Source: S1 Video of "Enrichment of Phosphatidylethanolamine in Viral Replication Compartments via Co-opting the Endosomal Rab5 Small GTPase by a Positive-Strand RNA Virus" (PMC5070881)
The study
The authors ask whether the small GTPase Rab5, a regulator of early endosomes, has any role in the replication of tombusviruses, plant RNA viruses that replicate on cell membranes. They use yeast and leaves of the plant Nicotiana benthamiana.

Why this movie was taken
It accompanies the confocal stills of plant cells making a Rab5 protein and a viral replication protein together. Leaves were agro-infiltrated to express both proteins from the 35S promoter, and epidermal cells were imaged live about 2 days later. Green is GFP-AtRab5B (Arabidopsis Rab5B, an early endosomal protein). Red is p33-RFP, the replication protein of Tomato bushy stunt virus (TBSV), used to mark the viral replication compartment. According to the text, no other viral components are present. Four panels: top left, green; top right, red; bottom left, green and red merged; bottom right, merge over a grey transmitted-light image. The printed clock runs from 0 to about 4 min 19 s, roughly 3.2 s per frame (calculated from the clock and frame count). Scale bar 20 µm.

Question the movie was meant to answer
Where is Rab5B in a plant cell that makes p33, how does its distribution compare with that of p33, and how do both behave over time?

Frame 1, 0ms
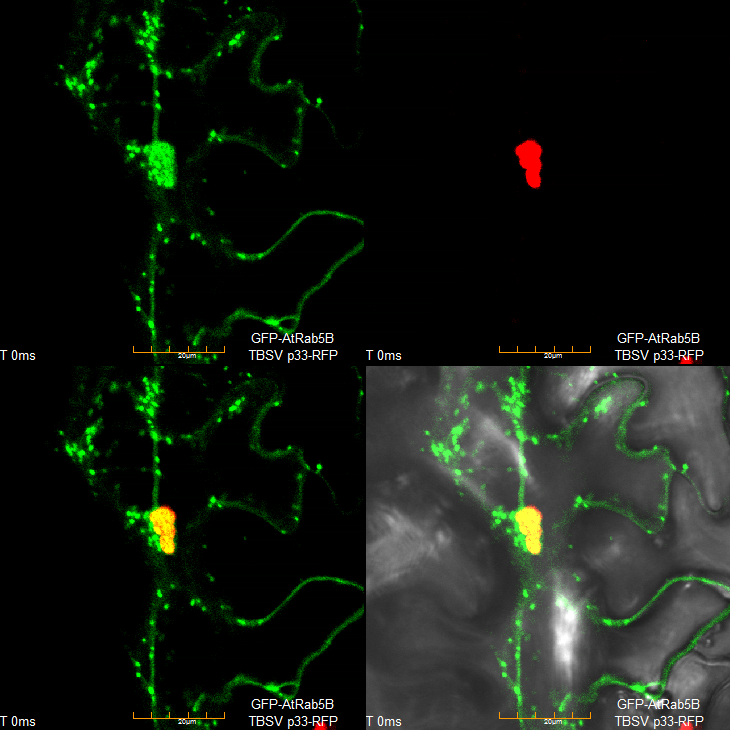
The cells are lobed pavement cells of the leaf epidermis. Their large central vacuoles press the cytoplasm into a thin cortical layer and narrow strands, and Rab5B outlines these as faint, wavy lines. In plant cells generally, Rab5 GTPases cycle between an inactive, largely cytosolic form and a GTP-bound form on endosomes, where they recruit tethering and fusion factors; actin-myosin streaming carries such organelles along. The many Rab5B puncta, scattered and clustered along the cytoplasm, are therefore probably endosomes, and the diffuse signal between them probably the cytosolic pool.

p33 is a membrane-anchored protein that self-associates and, in other work, gathers peroxisomes into large replication compartments. Without p92 polymerase or viral RNA, the structure here can report compartment assembly but not replication.

That assembly has already happened: nearly all visible p33 sits in one lobed body about 5 by 10 µm, with another at the field's edge. Rab5B fills the main body with a granular signal, while p33-free Rab5B puncta crowd its flank. Rab5B thus occupies two populations, one with p33 and one apart. Saturated p33 signal hides finer overlap, and 35S overexpression could exaggerate the association. Whether the puncta are delivered, docked or merely passing needs the following frames.

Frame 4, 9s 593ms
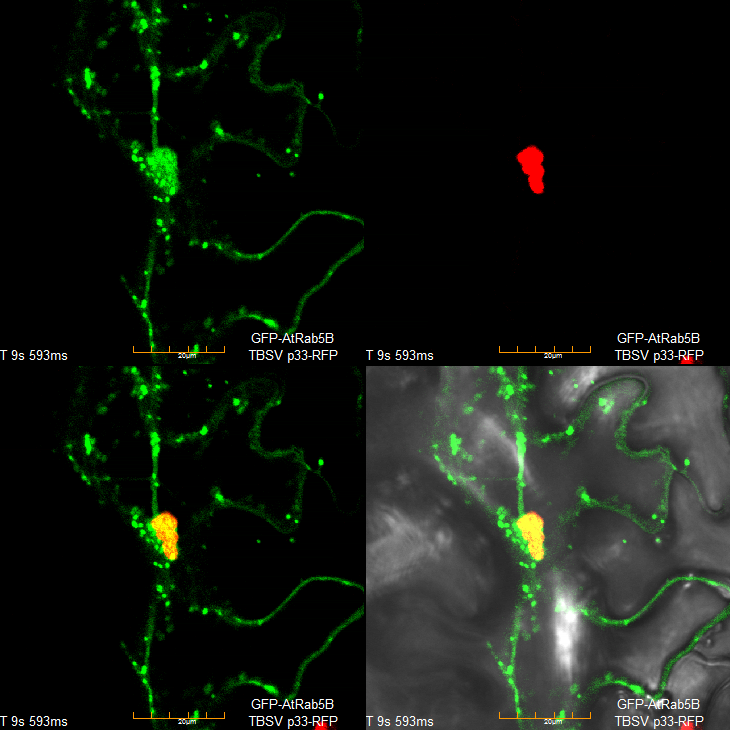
The two Rab5B populations now separate by mobility. The p33 body creeps about 1.5 µm along the cell's cytoplasm while nearby cell outlines hold still, so the body itself is moving, and it keeps its lobed form. Its granular Rab5B signal travels with it, which favours Rab5B being held on or among the compartment's membranes over endosomes merely passing in front of it.

Away from p33, Rab5B puncta rearrange within seconds: the cluster in the upper cytoplasm thins out, another tightens into a compact clump, and beads gather in the strand just below the body. This is probably actin-myosin transport, with the large aggregate slowed by drag or tethering. Frames about 3 s apart are too sparse to follow single puncta.

Puncta on the body's flank shuffle but stay beside it, suggesting local retention or crowded cytoplasm. None can be seen to fuse with it, so delivery remains unproven.

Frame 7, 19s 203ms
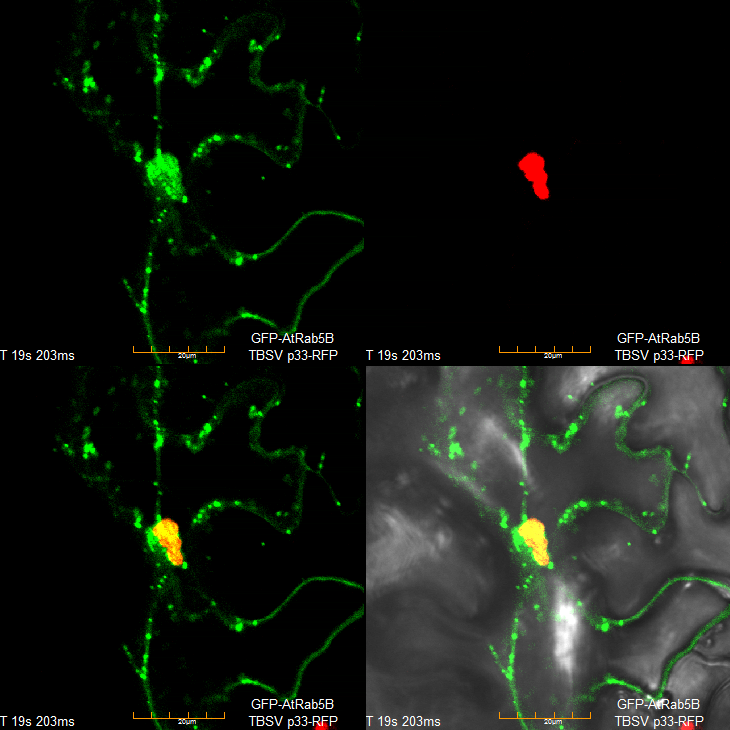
The p33 compartment stays intact and drifts about another 1.5 µm in the same direction, tilting slightly, while Rab5B remains across it. About 20 s of shared movement strengthens the case that this Rab5B is held in the compartment, though individual molecules could still exchange.

The p33-free puncta keep streaming, with no overall convergence on p33. Along the neighbouring cortical lobe, a tight cluster spreads into a row of beads extending toward the body over several micrometres. Along the cortex beyond it, puncta appear progressively farther away and gather into a bright clump. The strand above the body loses much of its beaded signal. Such mixed directions fit general actin-myosin traffic better than directed recruitment to p33.

On the body's flank, separate puncta give way to a denser p33-free patch, and one punctum now sits at its lower tip. The patch could be packed endosomes or fused membrane; neither that contact nor the patch shows entry into the compartment.

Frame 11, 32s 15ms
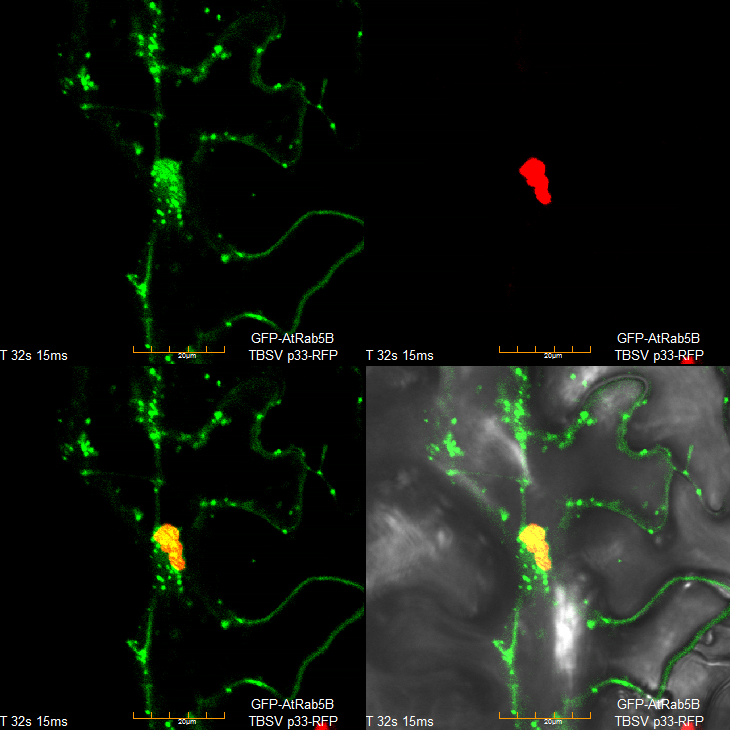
The dense Rab5B patch on the p33 body's flank loosens into separate puncta, several of which now cluster just past the body's narrow end. This favours packed, mobile endosomes over the fused membrane I offered as an alternative. They leave the flank but stay within a few micrometres of the body and carry no visible p33, so they exchange positions around it without detectably merging.

The p33 body creeps only about 1 µm further in roughly the same direction and keeps its lobes. This slower pace suits a bulky aggregate dragged or tethered in the cytoplasm. Its Rab5B is now somewhat weaker toward the narrow end, roughly three-quarters of the broad-end signal, through less Rab5B there or a tilt out of focus.

Elsewhere, traffic still does not converge on p33. Beads crowd the cytoplasm well above the body, while the row along the neighbouring lobe thins. A fine Rab5B-lined strand, probably transvacuolar, links the main strand to the cortex beside it. It has been faintly present since the first seconds and now carries a few beads, so it is an existing cytoplasmic bridge and a possible side route for endosomes.

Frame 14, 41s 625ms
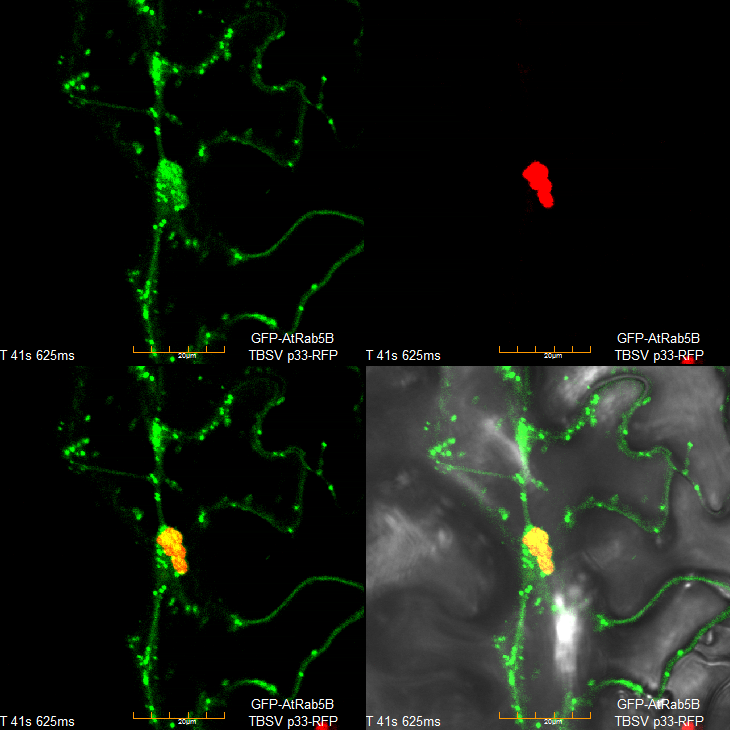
The p33 compartment keeps its lobes and its granular Rab5B while creeping about another 1 µm the same way, so the association outlasts considerable turnover in the traffic around it. The cluster just past its narrow end clears, while puncta appear where the lower strand begins and in a short file several micrometres to the side. Some flank puncta remain. This weakens the idea of local retention: endosomes near p33 probably pass through or pause briefly, although single ones cannot be followed.

Elsewhere, the clump on the lower strand spreads into beads along it, while scattered beads above the body give way to a dense elongated clump where strands meet. Such junctions could jam streaming organelles where actin tracks merge.

The fine strand becomes more distinct while its cortical end shifts, and a few beads appear past its crossing with the main strand, where it continues faintly toward the neighbouring lobe. This is what a mobile cytoplasmic strand carrying endosomes should do, though a small focus change could add to its brightness.

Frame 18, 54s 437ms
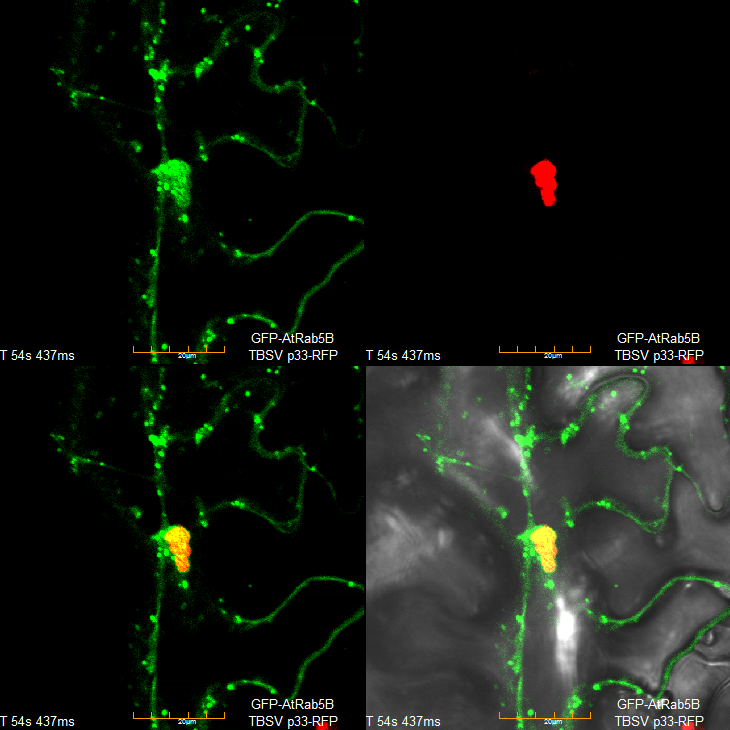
The p33 compartment now pivots more than it travels: its broad end swings about 2 µm away from the main strand while its narrow tip hardly moves, so its long axis lies closer to the strand's. Its Rab5B signal turns with it, as expected if that pool is held in the compartment. Uneven pulling by streaming cytoplasm, or tethering near the tip, could produce the pivot.

p33-free Rab5B puncta gather again on the strand-side flank, mostly beside the broad end, and stay packed there for several seconds. This revives the local retention I had doubted. However, the clump at the strand junction above, which has no visible p33, also persists and becomes more compact, so crowding at a bottleneck could explain both. Neither site shows endosomes entering p33 membrane.

The lower strand meanwhile loses most of its beads, and the fine strand dims near its crossing, through retraction or a shift in focus.

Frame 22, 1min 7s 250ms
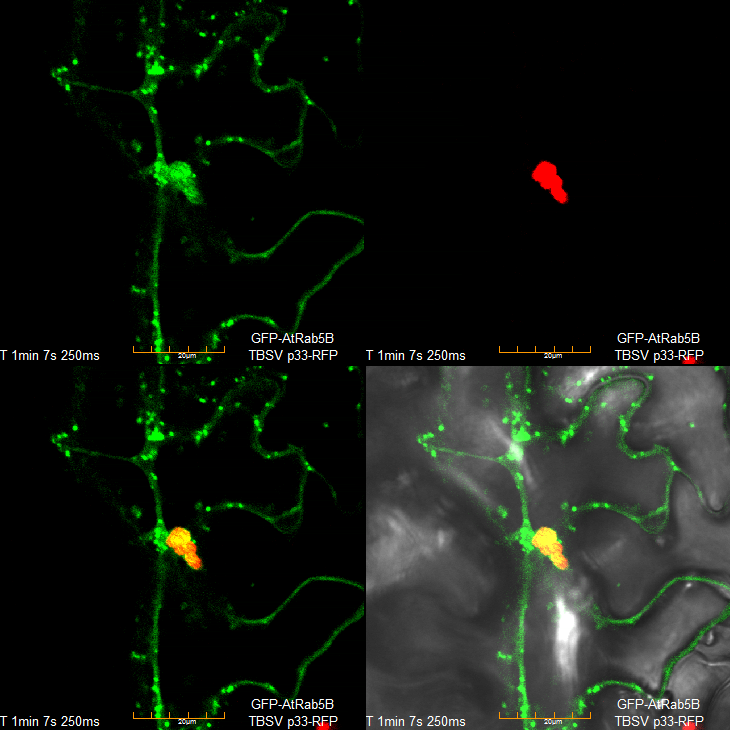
The p33 compartment pivots again, but about its other end: the narrow tip swings roughly 3 µm away from the main strand, mostly in the last 6 s, while the broad end stays almost still. This argues against my earlier guess of a tether near the tip. The broad end is probably now held against the strand, with the free tip swept by flowing cytoplasm. Rab5B turns with p33, but its signal at the tip drops further as the tip swings, to about 60% of that in the broad end. A drop tied to the swing favours tilt out of focus over loss of Rab5B, although saturated p33 cannot confirm it.

p33-free Rab5B puncta leave the tip early, yet a cluster persists where the broad end meets the strand. The p33-free junction above also stays crowded, so a bottleneck remains as plausible as specific capture.

The fine strand brightens instead of retracting, and its meeting point with the main strand shifts several micrometres away from the p33 body as the two form a Y. The main strand bends toward it, suggesting joined cytoplasmic strands under tension, probably on actin bundles.

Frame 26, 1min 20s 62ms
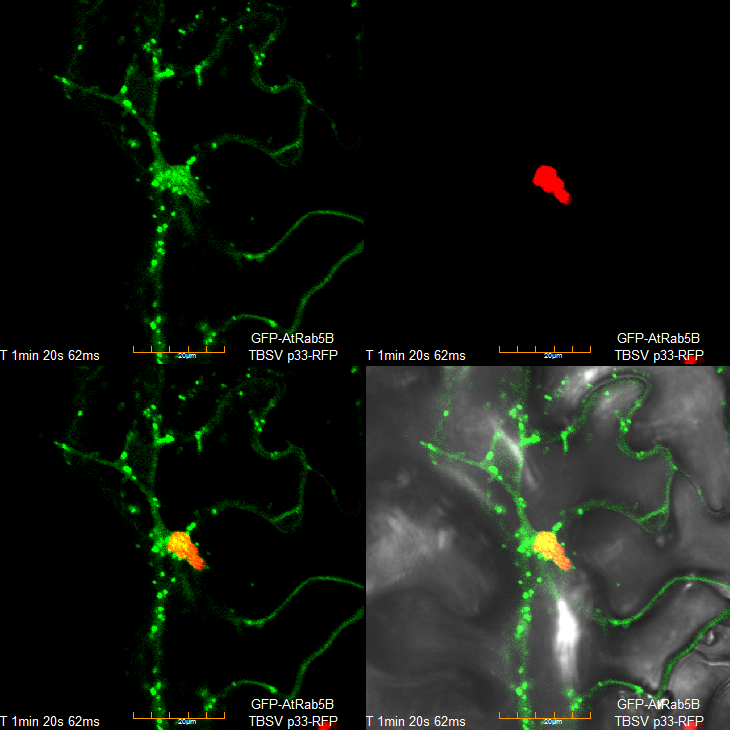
The strands above the p33 compartment are remodelling. The Y-shaped junction unzips toward the body, reversing its earlier shift: over about 10 s, the side strand peels off the main strand until the two meet just above p33. Faint Rab5B signal fills the triangle between them, probably a thin sheet of cytoplasm stretched as actin-supported strands pull apart, although a focus shift could contribute.

As the junction opens, its dense Rab5B clump breaks up and beads spread along both arms. This supports crowding at a bottleneck. Puncta still border p33's broad end, including a short file on the side away from the main strand, but the meeting point now lies close by, so retention by p33 cannot be separated from crowding.

The lower strand refills with Rab5B beads, which appear first far from the body and later within a few micrometres of it, without visible fusion. The p33 body stops pivoting, shifts only about 1 µm and keeps its Rab5B, still weaker toward the tip.

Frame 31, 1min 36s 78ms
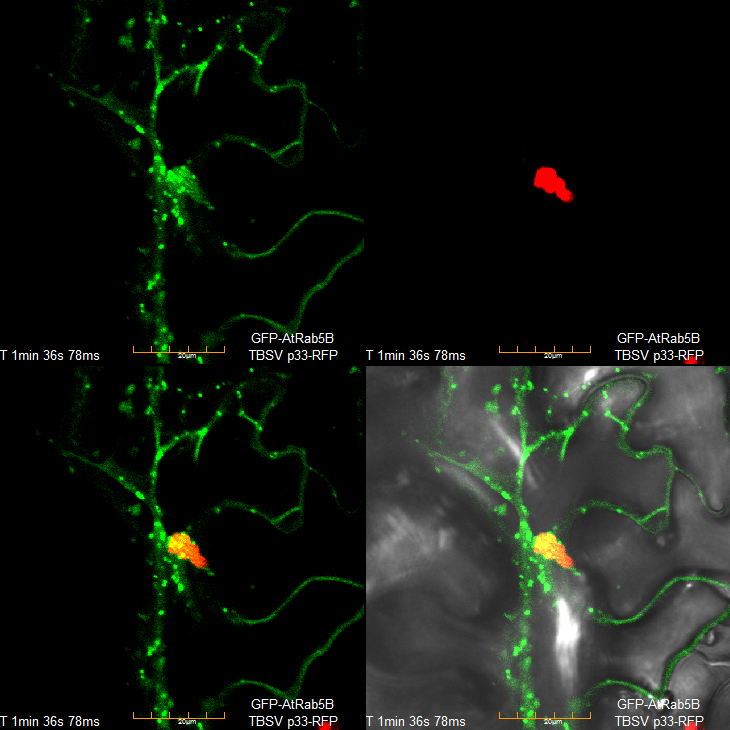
The strand network keeps remodelling while the p33 compartment stays parked, its tip shifting less than 1 µm. Its granular Rab5B is still much stronger in the broad end. By about 1 min 30 s a bright Rab5B bead overlaps p33 at the body's lower edge, near its waist, and it keeps that place for the rest of this interval. This is the first bead seen to stay with p33. It could be an endosome docked on the compartment or one held just above or below it; its arrival and any fusion are not resolved.

Above the body, a short Rab5B-lined stub on the main strand and a segment near the lobed cortex become one continuous strand, closing a gap of about 5 µm within roughly 10 s. Extension along actin could do this, as could an existing strand entering focus. On the opposite side, the cytoplasmic sheet narrows along the side strand, as expected if it is drawn in under tension. The side strand's far end then dims, by thinning or leaving focus.

Other p33-free Rab5B puncta pack where the strand meets the broad end, then form a dense patch beneath the body, and finally a looser file extends several micrometres below. For these, squeezing past p33 fits better than lasting capture, but single puncta cannot be followed.

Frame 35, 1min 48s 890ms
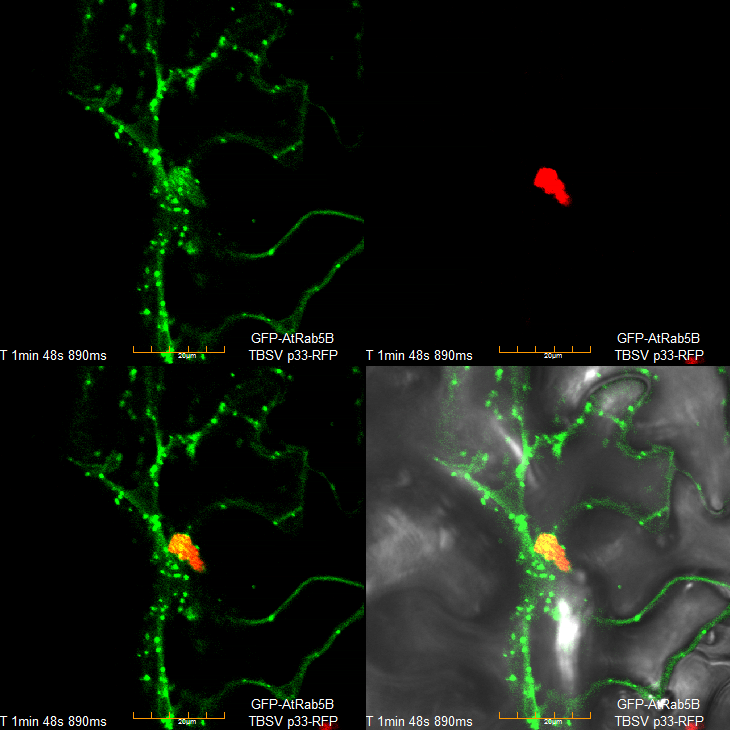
Endosome traffic continues past a nearly parked p33 compartment. The file of p33-free Rab5B puncta below the body lengthens from its broad end, its front advancing roughly 8 µm in about 6 s, then loosens into a scatter between the body and the lower strand. That pace, a little over 1 µm/s, suits actin-myosin streaming; in other work, organelles in the same plant average 0.6–1.5 µm/s [PMC4591342]. Most endosomes therefore pass.

One behaves differently: the bright Rab5B bead overlapping p33 at the body's waist keeps its place until about 1 min 49 s, some 19 s in all, although the p33 tip swings about 1 µm back toward the main strand. Lasting association of a single endosome is thus possible, but overlap in one focal plane does not show fusion. Rab5B remains strongest in the broad end.

Above, Rab5B beads clump at the branch point, then appear along the main strand just below it, suggesting another brief bottleneck. A blind side spur there shortens from about 6 to 3 µm into a beaded knot, probably by retraction. The side strand's far end, which had dimmed, regains signal and beads, so it had not been lost. The sheet between the side and main strands broadens again, making its earlier narrowing reversible, although focus could contribute.

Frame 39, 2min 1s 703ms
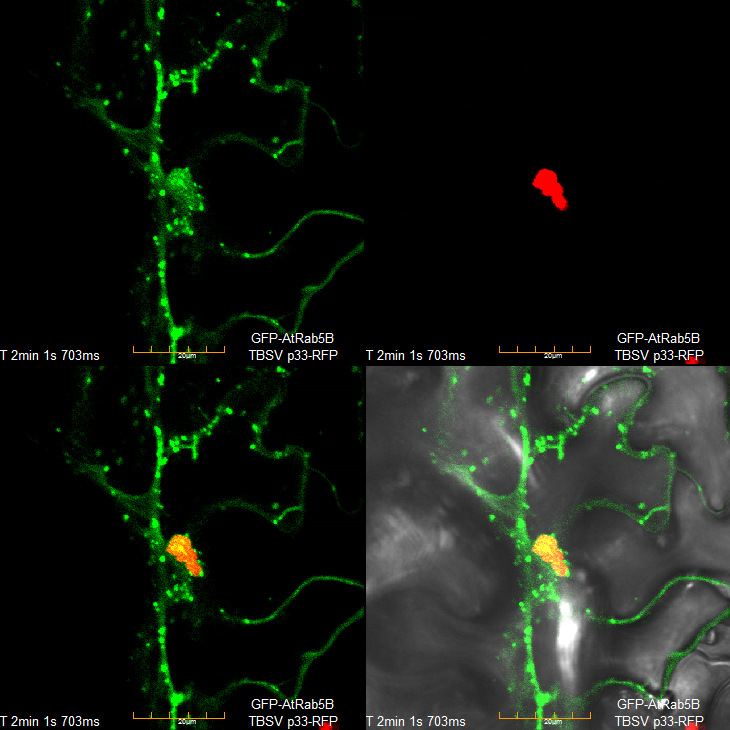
Endosomes beside the p33 compartment turn over again. The bead that had overlapped p33 at the waist is lost by about 1 min 52 s, by leaving, dispersing or going out of focus. The scattered p33-free Rab5B puncta below the body first lie several micrometres away, in short files nearer the lower strand. About 3 s later many pack just beneath the body, then tighten into a patch under its tip. These could be new arrivals or the same endosomes reversing. Repeated clearing and refilling fits brief pauses in a crowded corridor, though weak, reversible tethering remains possible.

The p33 body shifts only about 1 µm. Rab5B becomes more evident at its tip, with beads along the edge. This favours tilt or focus over a lasting shortage of Rab5B there, but overlying endosomes could contribute; fusion is still not visible.

The side strand loses most of its beads, while the sheet joining it to the main strand takes on a smooth concave edge, as expected of a cytoplasmic film under tension. The spur I thought was retracting lengthens again, and from about 1 min 52 s a second thin bridge joins it to the main strand, so it is no longer blind. Farther along the lower strand, Rab5B gathers into a persistent clump, probably another bottleneck.

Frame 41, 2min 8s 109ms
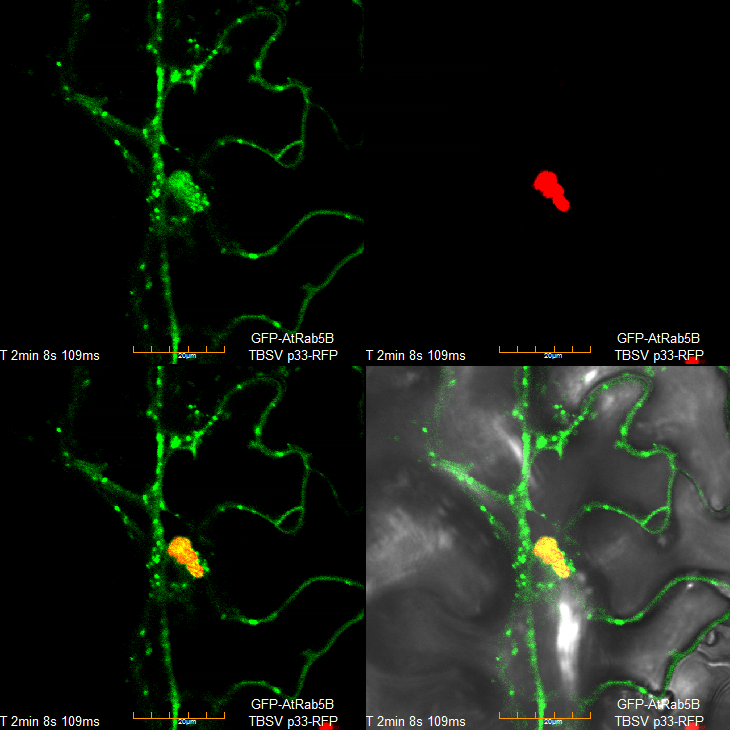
Rab5B now spreads more evenly through the p33 compartment, including the tip, where its signal had been weak. The compartment shifts less than 1 µm, and neighbouring cortical outlines sharpen, so a small focus or tilt change is likelier than new Rab5B arriving. This strengthens the view that Rab5B occupies the whole body.

The p33-free endosomes again change places around it. Most of the patch beneath the tip clears within about 3 s, while puncta crowd the strand-side flank, a short row remains below, and several beads line the tip's outer edge, the side away from the strand. Rapid turnover favours brief pauses, with no visible fusion. The lower-strand clump I called persistent shrinks and then disperses, as expected of a temporary bottleneck.

The cytoplasmic sheet resolves into a narrower side strand and a separate, beaded strand beneath it, with a gap between. The sheet may have split or drawn into its edges under tension, although focus could contribute. The bridge at the upper spur tightens into a small web with a Rab5B clump at its base, another sign of continuing strand remodelling.

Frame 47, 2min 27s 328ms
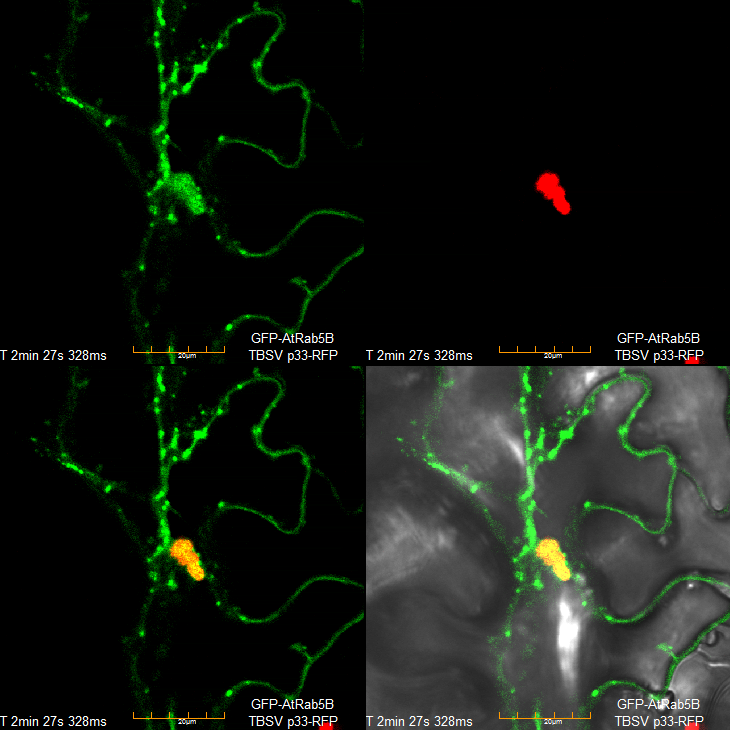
The cytoplasmic strands reorganise around a p33 compartment that shifts less than 1 µm. The straight strand below it fades between about 2 min 11 s and 2 min 18 s, leaving only a remnant at its far end. The cortical outlines stay sharp, so it probably thinned, broke or left the focal plane on its own. The compartment barely responds, so pull from that strand was probably not holding it in place. The upper strand then swings about 2 µm toward it and abuts the broad end.

The side strand fills with Rab5B beads, then loses its clear link to the main strand. The bridge above opens into a loop and ends as a V joined to the main strand. A short strand across a cortical lobe also collapses into the corner, as expected if tension zips strands together.

On the strand side, p33-free Rab5B puncta collect beside and below the compartment, then mostly clear, while Rab5B stays throughout the p33 body. By contrast, one or more Rab5B beads remain against the body's outer edge, away from the strand, through the whole interval. They lie too close to p33 to separate docking from confinement between p33 and the cortex. Turnover is therefore rapid on the strand side but not everywhere.

